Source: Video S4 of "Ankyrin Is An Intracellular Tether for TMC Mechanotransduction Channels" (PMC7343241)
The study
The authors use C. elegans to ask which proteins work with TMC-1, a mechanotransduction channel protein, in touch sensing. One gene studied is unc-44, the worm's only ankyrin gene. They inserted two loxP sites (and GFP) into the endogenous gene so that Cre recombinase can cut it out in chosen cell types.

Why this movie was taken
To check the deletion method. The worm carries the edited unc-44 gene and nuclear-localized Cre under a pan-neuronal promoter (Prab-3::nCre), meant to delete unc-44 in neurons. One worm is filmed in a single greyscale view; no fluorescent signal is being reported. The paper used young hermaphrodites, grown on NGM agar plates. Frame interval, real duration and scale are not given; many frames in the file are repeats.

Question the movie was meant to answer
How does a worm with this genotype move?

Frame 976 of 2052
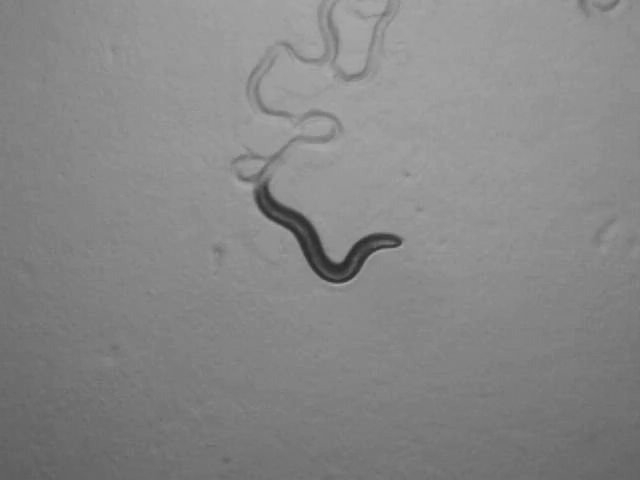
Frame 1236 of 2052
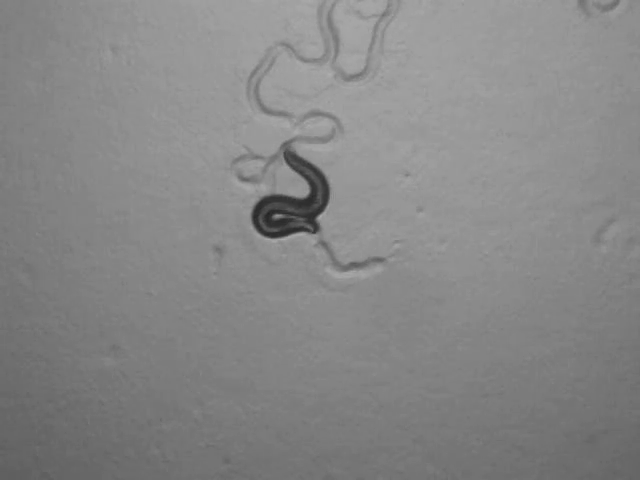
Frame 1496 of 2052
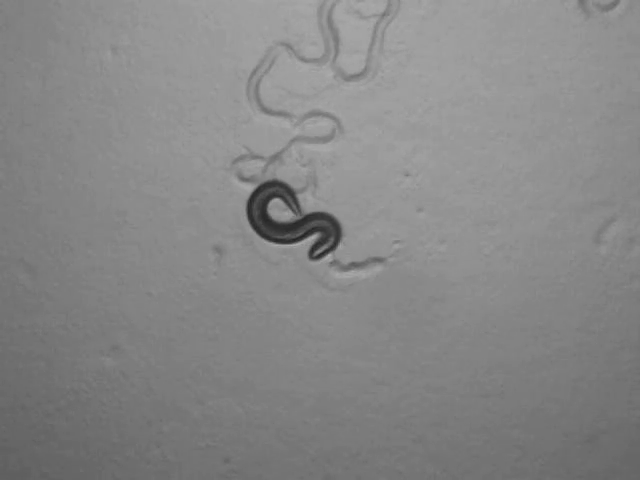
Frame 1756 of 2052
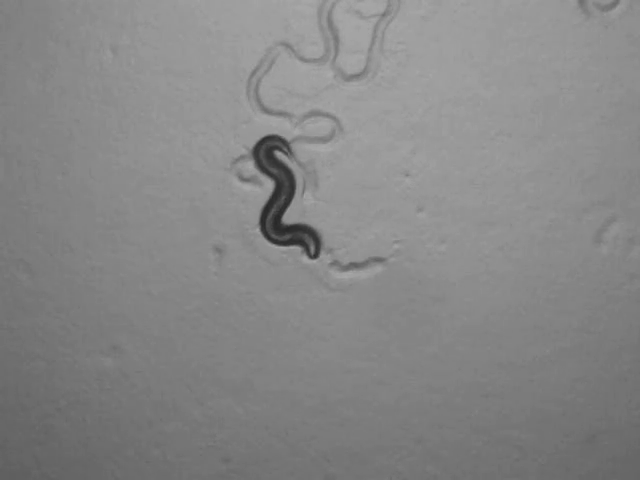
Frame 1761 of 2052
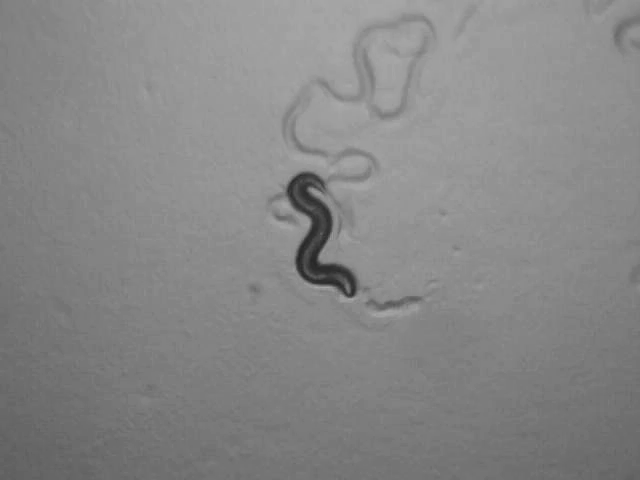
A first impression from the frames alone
The hairpin and both tail loops may be one long-lived bend anchored on the agar, with the body shuttled back and forth through it. Seen: the apex of the deep bend formed when the tail curls during the first reversal (1055-1113) stays at nearly the same agar position, within about a body width or so. It stays there through the hairpin (1231-1236), the forward bout with the head coil (1289-1465), the second tail loop (1496-1582) and the reopening (1641). Its curvature has the same sign throughout, while different body segments move through it in both directions. The notes count two tail loops as repeated events, but the second may be the first bend re-entered by the reversing tail. Inference: the worm may be trapped because direction keeps switching before this bend can leave either end. This could be proprioceptive or groove-guided memory of a bend, not two independent failures of the backward circuit. That would reduce the independent evidence for a backward-specific defect.

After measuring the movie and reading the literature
Two tail loops share one lasting body bend
In one episode of one poorly coordinated worm, a single deep body bend lasts while the worm slides backward, forward and backward again through it, and each of the two tail loops is closed by additional curling of the tail on the same side.

What cannot be settled comes first. This is one episode in one knockout worm, with two direction switches and two loops. No second knockout movie exists, the frame interval is unknown, and no muscle or nerve activity was recorded. Cause, including proprioceptive memory, is untested.

The first reader's observation holds. The stage was still. A midline fitted in all 196 kept frames shows one bend, always toward the same side, from 977 to about 1640. The worm backs through it, crawls forward through it, then backs again. Between 1197 and 1441 its apex stays within 7 px of its mean while half the body slides past. At 1437 it is nearest to leaving by the tail, yet still turns the body by 126-137 degrees with the tail tip excluded. The stated refutation is not met. Anchoring is weaker outside that window: the early apex is 10-20 px away, and in the second loop the sharpest bending is elsewhere.

The interpretation is only partly right. In 2 of 2 loops, turning rises during the backward bout: 176 to 253 degrees, then 137 to 337, with similar gains for other assumed body lengths. In the second, the added bending becomes a separate bend by 1673. In the first, no separate bend was resolved, and the added bending may be a normal backward wave starting. So the loops share a starting posture but are not one event. They are weak, not independent, evidence of a backward fault.

The groove is followed to 1493, after which the tail departs by 5 to 14 px on average. Groove guidance alone does not form the loop.

The control worm also keeps a bend through its one tracked direction switch. Its apex drifted about 30 px, so the match is in persistence and not in tight anchoring. In its reversal, tail bends travel headward roughly in step with sliding; in the knockout they lagged at the start of both bouts, 0.09 against 0.25 and 0.05 against 0.27 body lengths. That is a lead from one animal of each kind. Later stillness of the tail bend is not evidence, because the worm barely slid.

The paper reports locomotion defects resembling unc-44 mutants, without posture analysis, in the text, Figure 5 and both supplements searched. The nearest paper opened, PMC5780044, shows the normal travel of bends in each direction. What is new is a descriptive case: one bend re-used across two switches. Curvature maps of more animals, with reversals from a straight posture, would test whether tail bends really lag.

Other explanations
1. Two independent loops with the first bend gone between them: about 0.03. Refuted for this episode by a bend of at least 126 degrees at 1437.

2. The first bend simply re-entered, nothing added: about 0.10. For: continuity; tail on its earlier trail (mean within 2 px) to 1493. Against: turning grows in 2 of 2 loops, and a separate bend remains after the second.

3. Passive groove guidance as main cause of the second loop: about 0.10. For: retracing to 1493. Against: from 1505 to 1577 the tail is 5 to 14 px (mean) off its trail, up to 21 px including some model overshoot.

4. Proprioceptive memory needed for the held bend: about 0.10; untestable here, and the control also holds a bend.

5. Stage, splice or repeat-frame artefact: below 0.02.

6. Added tail bending is just the normal start of a backward wave: not excluded for loop 1, where the bend does later move headward (1121-1237). This is compatible with the best explanation and is the main reason not to call it a defect.

Items overlap, so they do not sum to 1.

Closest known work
PMC5780044 (opened by keyword) is nearest: curvature kymographs show bends travelling head to tail in forward and tail to head in backward crawling, with A-type motor neurons driving backward motion. Same: the direction rule. Left over: an unc-44 neuronal knockout worm re-using one bend through two switches, in one episode.

PMC7343241 (opened): same movie, qualitative locomotion defect only.

PMC4807823 (opened by keyword): unc-44 loss gives strong uncoordinated movement; no loop kinematics in passages read.

PMC4277086 (opened by keyword): crawling bends and possible proprioceptive control; no bend followed across switches in passages read.

PMC7986531 (opened by keyword): backward undulation in GABA mutants; shrinking, not looping.

Agar groove-following with little slip is established knowledge; searches 29 and 35 gave no paper on it that I opened.

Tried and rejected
Threshold skeletons followed trails and cut across touching limbs. Unseeded tracking lost the tail at the hairpin; replaced by seeded two-way tracking. Control fits at 1293-1340 were bad (about 0.3) and not used. Maximum curvature is a poor marker in the second loop because it jumps to the tail, so a fixed agar point was used. Turning that included the tail tip (318 and about 380 degrees) was inflated by overshoot; values for s<0.92 replace it. My earlier reading that a stationary tail bend in 1600-1757 shows a stalled wave was dropped, since the body hardly slid then. Frame differences exceeded the repeat threshold in all kept frames, so no repeat filter was used. Ventral or dorsal side could not be told.

